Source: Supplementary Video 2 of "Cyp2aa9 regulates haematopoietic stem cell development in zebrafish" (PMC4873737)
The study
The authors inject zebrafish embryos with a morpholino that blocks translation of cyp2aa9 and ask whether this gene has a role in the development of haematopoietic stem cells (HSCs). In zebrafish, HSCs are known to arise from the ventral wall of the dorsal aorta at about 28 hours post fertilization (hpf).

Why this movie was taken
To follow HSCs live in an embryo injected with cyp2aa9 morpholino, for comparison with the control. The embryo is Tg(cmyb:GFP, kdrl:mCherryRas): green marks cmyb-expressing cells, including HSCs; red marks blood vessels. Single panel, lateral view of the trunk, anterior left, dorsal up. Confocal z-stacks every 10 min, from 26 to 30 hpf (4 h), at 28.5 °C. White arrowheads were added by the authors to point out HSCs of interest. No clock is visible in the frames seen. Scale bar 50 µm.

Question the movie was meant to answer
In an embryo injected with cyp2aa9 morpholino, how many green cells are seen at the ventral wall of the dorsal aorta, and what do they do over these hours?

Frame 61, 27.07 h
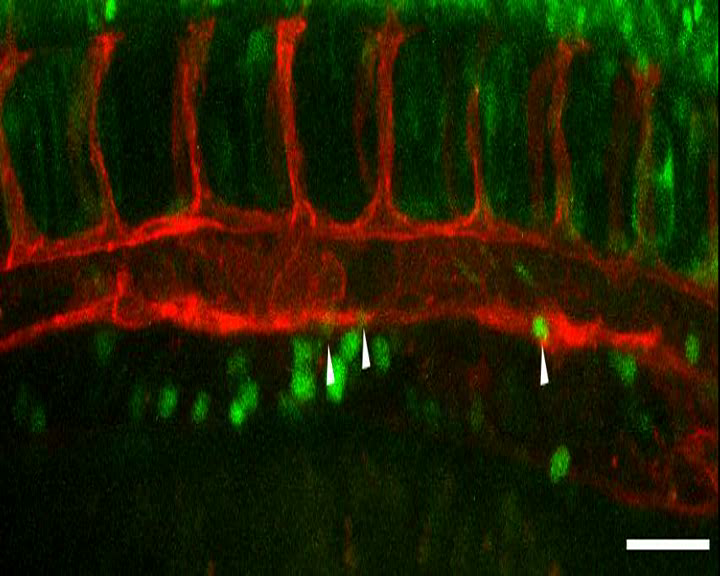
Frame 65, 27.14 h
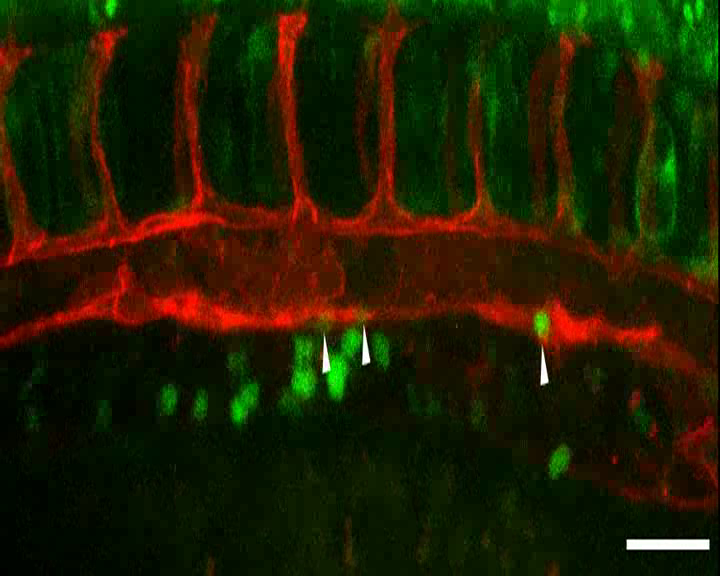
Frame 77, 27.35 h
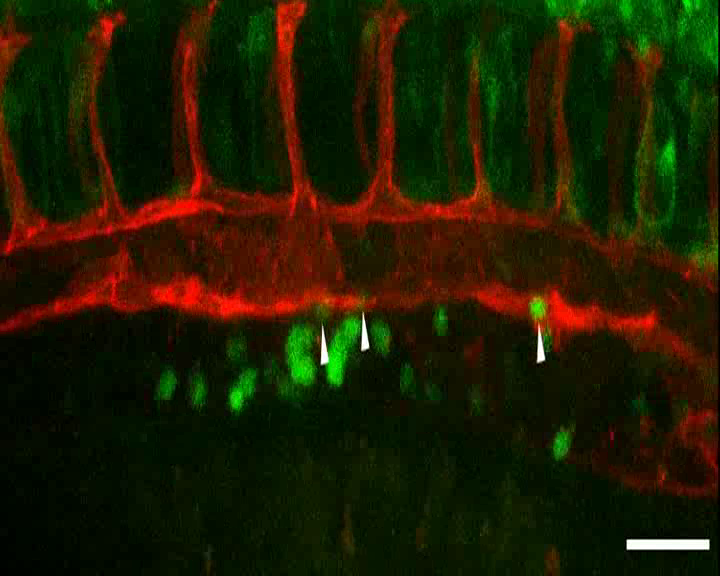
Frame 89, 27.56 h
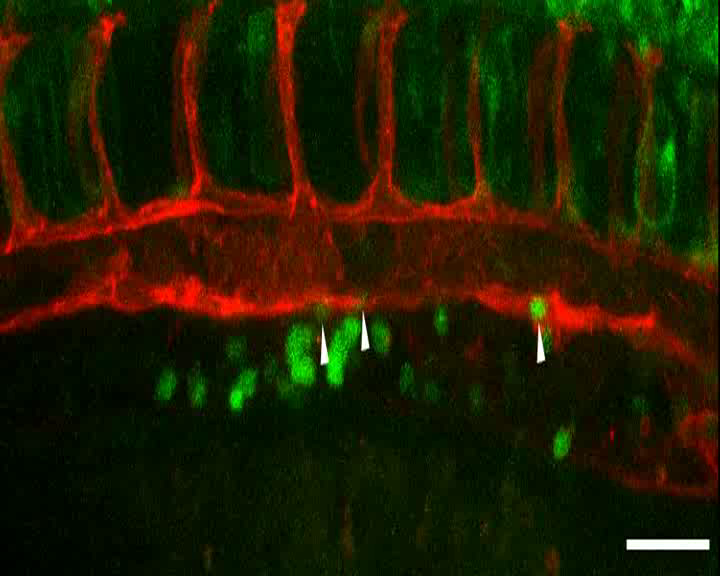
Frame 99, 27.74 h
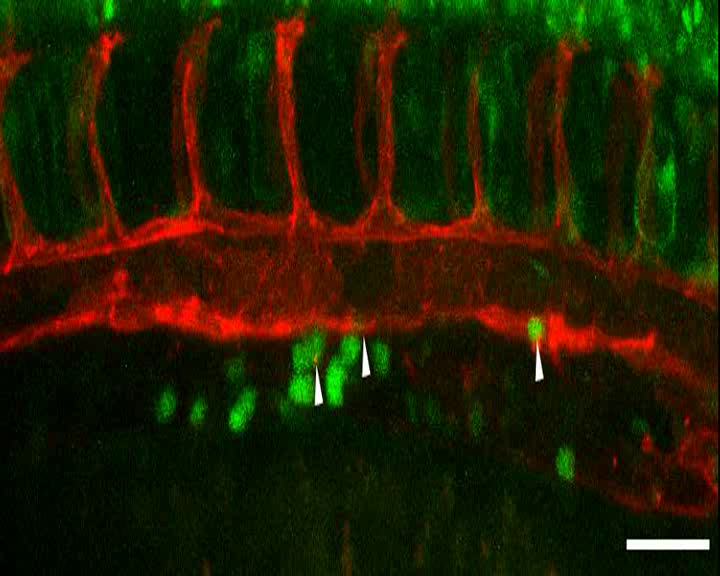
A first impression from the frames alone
A weakly cmyb-positive cell sinks out of the aortic floor but is lost soon afterwards. Seen: the weak GFP moves from the wall to its underside (26.9-27.6 h), the wall site empties, a GFP body lies in the gap below at 28.03-28.40 h, and it is gone by 28.47 h while its bright neighbours remain. Known: basal bending is how HSCs exit. Inference: in this embryo, failure may also occur after exit (death, dimming or loss into the vein), not only through too few cells starting. The step from wall to gap is not continuous, and the body below is brighter than the cell was in the wall, so it may be a different cell.

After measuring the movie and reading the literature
Faint cell leaves aorta floor, then disappears
In one cyp2aa9 morphant, 1 of the 3 marked cells slips out of the floor of the aorta and a green body below it is later lost from view, but the authors' own arrowheads already follow this object, and nothing in the movie tells death from ordinary migration into the vein.

Not testable here: depth, identity and fate of the cell need raw z-sections, photoconversion and a death reporter. The claim kept is 1 of 3 marked cells in 1 morphant.

What is seen. Two faint green cells sit in the floor of the aorta at 26 h. The left one slides down and anteriorly to the underside of the wall: GFP there doubles from 32 to 66, then falls to 32 and stays near background after image 139, while the second faint cell does not fade. This is not bleaching or general focus loss.

In the next acquisition (image 101, from 27.58 h) a green body lies directly below, against the left bright column. It is missing in image 114, one is back between the columns in images 126 and 139, and it is gone from frame 140 (gap signal 90, 41, 101, 101, 36). The first reader missed the early appearance and the empty image. Frame order is proper, so the empty image is genuine and weakens the claim that a single cell was followed. The body is also brighter than the wall cell was. About four other short-lived bodies appear along the strip under the aorta: sparse enough that chance alone is unlikely to put one here, common enough to keep a passing cell as a serious rival.

What is not shown. Newborn blood stem cells normally leave this space by the vein. A projection with about 13 minutes between images (19 images over the stated 4 h; the stated 10 min would give 3 h) cannot separate this from death or from hiding behind a column. No fragmentation is seen, and the red speck in the gap is there throughout. In the control, one bright cell extends below the wall and stays traceable to the end, but it is one cell, and control images 51-89 are probably out of order.

The paper. The authors' arrowhead follows this object from the first image to image 139, even through the empty one, and is then removed: three becomes two, as in Fig. 1j and 1l. The text says residual cells still bud; Fig. 4 reports more dying cells at 36 h; circulation looks normal. The event is thus annotated but its loss not discussed. Death during emergence was shown directly in pten mutants, 13 of 24 cells.

Verdict. The movement is real, identity for the last two images is about even, and failure after exit is an untested idea (about 6%).

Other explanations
1. A different, mobile GFP cell passes through the gap (about 30% for image 101, about 50% for images 126/139). For: other short-lived sub-aortic bodies in the same movie, at x440,y336 in image 89, x215,y345 in images 114-126 and x110 in image 139; brighter and intermittent. Against: it lies directly under the emptied wall site, and such bodies are sparse.
2. Death or disintegration after exit (about 10%). For: more TUNEL-positive cells in the AGM of morphants at 36 hpf. Against: that is hours later and the dying cells are not identified; no fragmentation is seen. The red speck in the gap is present from image 1 to 226, so it is not debris of this cell. A second red-yellow speck appears only in image 126 and is not diagnostic.
3. Reporter dimming (about 5%): the body is bright in its last image and at background in the next, too abrupt for simple dimming.
4. Depth change (possible contributor): neighbours and the second wall cell stay steady through images 101-151, which excludes gross focus loss but not one cell crossing the edge of the stack.
5. Bleaching, gain or frame reordering in this movie: rejected.

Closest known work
Nearest opened: PMC8049872. In ptena/ptenb mutants 13 of 24 HSPCs began bending out, failed to detach and disintegrated, against 0 of 75 in siblings or wild type, with caspase-3 and acridine orange. Same: loss at or after the start of emergence, seen live in zebrafish. Differs: other gene, later stage (35-48 hpf), death shown directly, failure before detachment. What would be left as new is loss after detachment in a cyp2aa9 morphant, which is not shown here.
PMC4873737 (source, opened): same embryo and arrowheads; residual cells still bud and apoptosis rises at 36 hpf; this cell's loss is not described.
PMC11986847 (opened): cells leaving the aortic floor either stay in the niche beneath or pass through the vein, the ordinary exit that could explain this disappearance.
PMC10281259 (search listing only): impaired survival of nascent HSPCs with heme-deficient red cells.
PMC13354807 (search listing only): trmt61a loss reduces HSPCs with p53-dependent apoptosis.
PMC4998007 (opened): nothing on bursting or abortive emergence in the passages returned.
PMC11545745 (opened): myb acts in zebrafish multiciliated cells, a lead that the bright stationary sub-aortic columns may be kidney-tubule cells rather than HSCs (inference).

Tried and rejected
- Bleaching, gain or global focus as the cause: background, second wall cell and neighbours are steady.
- Frames out of order in the morphant movie: rejected by the all-pairs similarity matrix.
- Red speck as remains of the cell: present from image 1 to 226.
- Control intermittency as a natural match for empty image 114: the control body seemed to drop, return and drop again, but control images 51-89 look misordered. Image 39 matches 89 best, 51 matches 101 and 76; order 39, 89, 64, 76, 51, 101 raises mean neighbour similarity from 0.688 to 0.711. It then drops once, so I do not use it.
- Mere chance passage as a full explanation: short-lived bodies do occur elsewhere, so it is kept as a rival, not rejected.
- Automatic peak in the wall box: contaminated by the right-hand column, replaced by fixed boxes.
- Automatic blob tracker as a count of transient bodies: many hits are arrowhead occlusions or split columns; replaced by the strip scan of a check.

